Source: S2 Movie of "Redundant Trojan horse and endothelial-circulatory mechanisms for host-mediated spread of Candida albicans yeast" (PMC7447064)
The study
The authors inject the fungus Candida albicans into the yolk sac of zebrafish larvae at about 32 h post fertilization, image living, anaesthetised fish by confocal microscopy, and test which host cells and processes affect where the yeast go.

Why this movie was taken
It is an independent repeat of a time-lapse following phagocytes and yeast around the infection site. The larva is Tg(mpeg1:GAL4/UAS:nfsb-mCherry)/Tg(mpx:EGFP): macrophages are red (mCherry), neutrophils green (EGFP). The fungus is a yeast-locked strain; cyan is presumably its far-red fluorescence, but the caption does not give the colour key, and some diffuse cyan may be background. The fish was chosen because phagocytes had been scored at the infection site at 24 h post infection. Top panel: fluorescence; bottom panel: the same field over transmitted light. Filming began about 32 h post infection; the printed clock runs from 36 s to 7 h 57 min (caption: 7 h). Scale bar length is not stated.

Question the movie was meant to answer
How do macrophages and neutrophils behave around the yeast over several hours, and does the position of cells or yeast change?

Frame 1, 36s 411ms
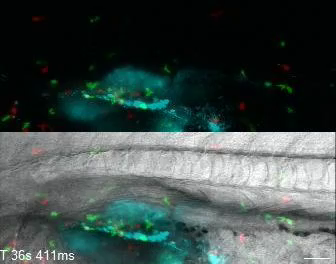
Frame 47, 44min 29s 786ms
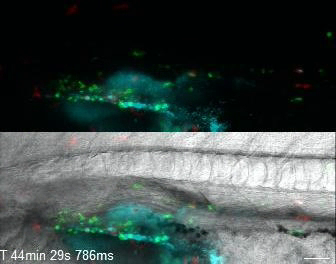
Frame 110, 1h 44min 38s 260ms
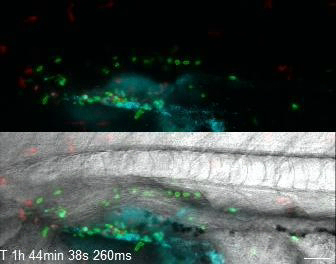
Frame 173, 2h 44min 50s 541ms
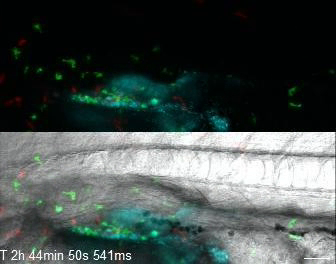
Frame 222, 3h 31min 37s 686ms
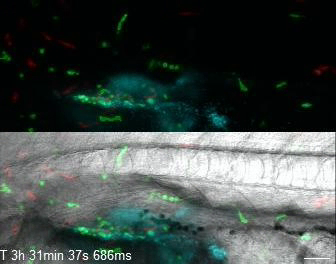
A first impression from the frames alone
A second yeast deposit a few scale bars away is visited by neutrophils but does not hold them. Seen: neutrophils touch or overlap the tailward cluster near 4 h 58, 6 h 04, 6 h 58 and 7 h 08 min, and lie at its edge at 6 h 23 min. Each leaves within minutes and the cluster keeps its shape, while neutrophils stay massed on the band. Another neutrophil heads toward it and turns away near 5 h 17 min. Inference: the cluster may lie inside the yolk or beneath the yolk syncytial layer, be masked or dead, or lack the swarm signals made at the band. This is a within-animal contrast between a defended deposit and a largely ignored one.

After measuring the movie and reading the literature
Neutrophils pass over a second yeast clump
In one infected zebrafish larva, neutrophils stayed packed around one band of yeast, but in the last four hours only four short contacts with a second yeast clump were detected, no more than over nearby ground; why the clump does not hold them is untested.

The cause of this contrast cannot be tested here: the movie has no depth, no marker of living yeast and no readout of neutrophil signals. What can be counted is behaviour, in one larva.

Neutrophils gather on a band of yeast over the yolk, while a compact clump further tailward does not hold them. In the last four hours I detected four contacts with the clump; all four ended within minutes, and three were full crossings by different cells. Boxes along the band were occupied in 32 to 100% of late frames, the clump in about 6%. The band itself thinned: three of its four boxes lost neutrophils with time, and only the headward part stayed full.

"Visited" claims too much. The clump was occupied in 16 of 250 late frames; its outline moved to nine nearby positions gave 2 to 34. Those positions are not independent, and six of nine were quieter than the clump, so weak attraction is not excluded. One cell crossed the clump, turned back and skirted its edge. No slowing was found, with only nine steps measured. The clump dims as the diffuse haze does, so loss of its yeast is not shown.

Early on the clump's margin was not ignored. In the first 40 minutes a macrophage lies along its edge and neutrophils touch its flank. The field edge cuts the clump then.

In S18 Movie, another fish with the wild-type strain, phagocytes pack two foci beside a central fungal mass. A site on that mass holds neutrophils in 12 to 29% of frames, against 59 to 100% at the foci. This only partly matches: the mass has more neutrophils than the one yeast-free box (1 to 8%), and macrophages cover it above the field average. S13 looks similar by eye. S1 and S12 have no second deposit to compare.

My best guess, at about even odds, is that the clump lies inside the yolk or below the surface on which the cells crawl. The nearest paper I opened states that phagocytes cannot enter the zebrafish yolk. Yet unreachable bacteria in the notochord still draw crowds, and killed yeast recruit poorly in this model, so silent yeast remain possible.

The paper reports recruitment per animal. Fig 7B appears to show the contrast in a still, without comment. Several figures and supplements remain unopened. What is left as new is a within-animal comparison over time, in one larva: a modest new case of a known kind.

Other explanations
1. Reachable but weakly signalling, dead or masked yeast (about 25%). For: UV-killed yeast draw neutrophils in far fewer larvae than live yeast (S3 Fig); cells reach the edge and leave. Against: fluorescence falls only as the haze does, which does not prove viability.
2. Winner-takes-all recruitment to the established swarm (about 17%). For: S18 has persistent foci beside a sparsely covered mass. Against: 4 late contacts start no focus here; signals are not imaged.
3. Detection or field-edge artefact (about 8%). For: cut off in frames 1-150; temporal background subtraction would miss a cell that never moves; the first contact was undercounted. Against: crossings are plain by eye, and the clump's G/B ratio stays at 1.00-1.02.

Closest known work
Nearest: PMC10194968 (opened). Legionella aggregates in the yolk region are not cleared; the authors say phagocytes cannot enter the yolk. Same: microbial aggregates in zebrafish yolk escape phagocytes. Left as new: two fungal deposits compared in one animal over time, and detected traffic over one no higher than nearby.
PMC6049935 (opened): unreachable E. coli in the notochord, yet phagocytes mass around it. Same: a barrier. Different: recruitment is strong.
PMC7184738 (abstract only): human neutrophils swarm over Candida clusters in vitro; no ignored cluster in the abstract.
PMC7447064 (source, opened): recruitment differs between larvae; Fig 7B appears to show it between deposits.

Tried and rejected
A plain G-1.25B threshold over the clump was replaced by temporal background subtraction, because bright cyan masks green. Contacts as proof of attraction were not supported by the shifted masks, though the S18 control box goes the other way. Slowing was tested and not found, 9 steps. Loss of clump yeast was not supported, since the haze fades equally. Whole-mass cover in S18 gave neutrophils 0-1.7% on the mass, but macrophages often above the surrounding ring. Red runs at 381-385, 436-439 and 445-449 coincide with green crossings and are treated as bleed or compression.

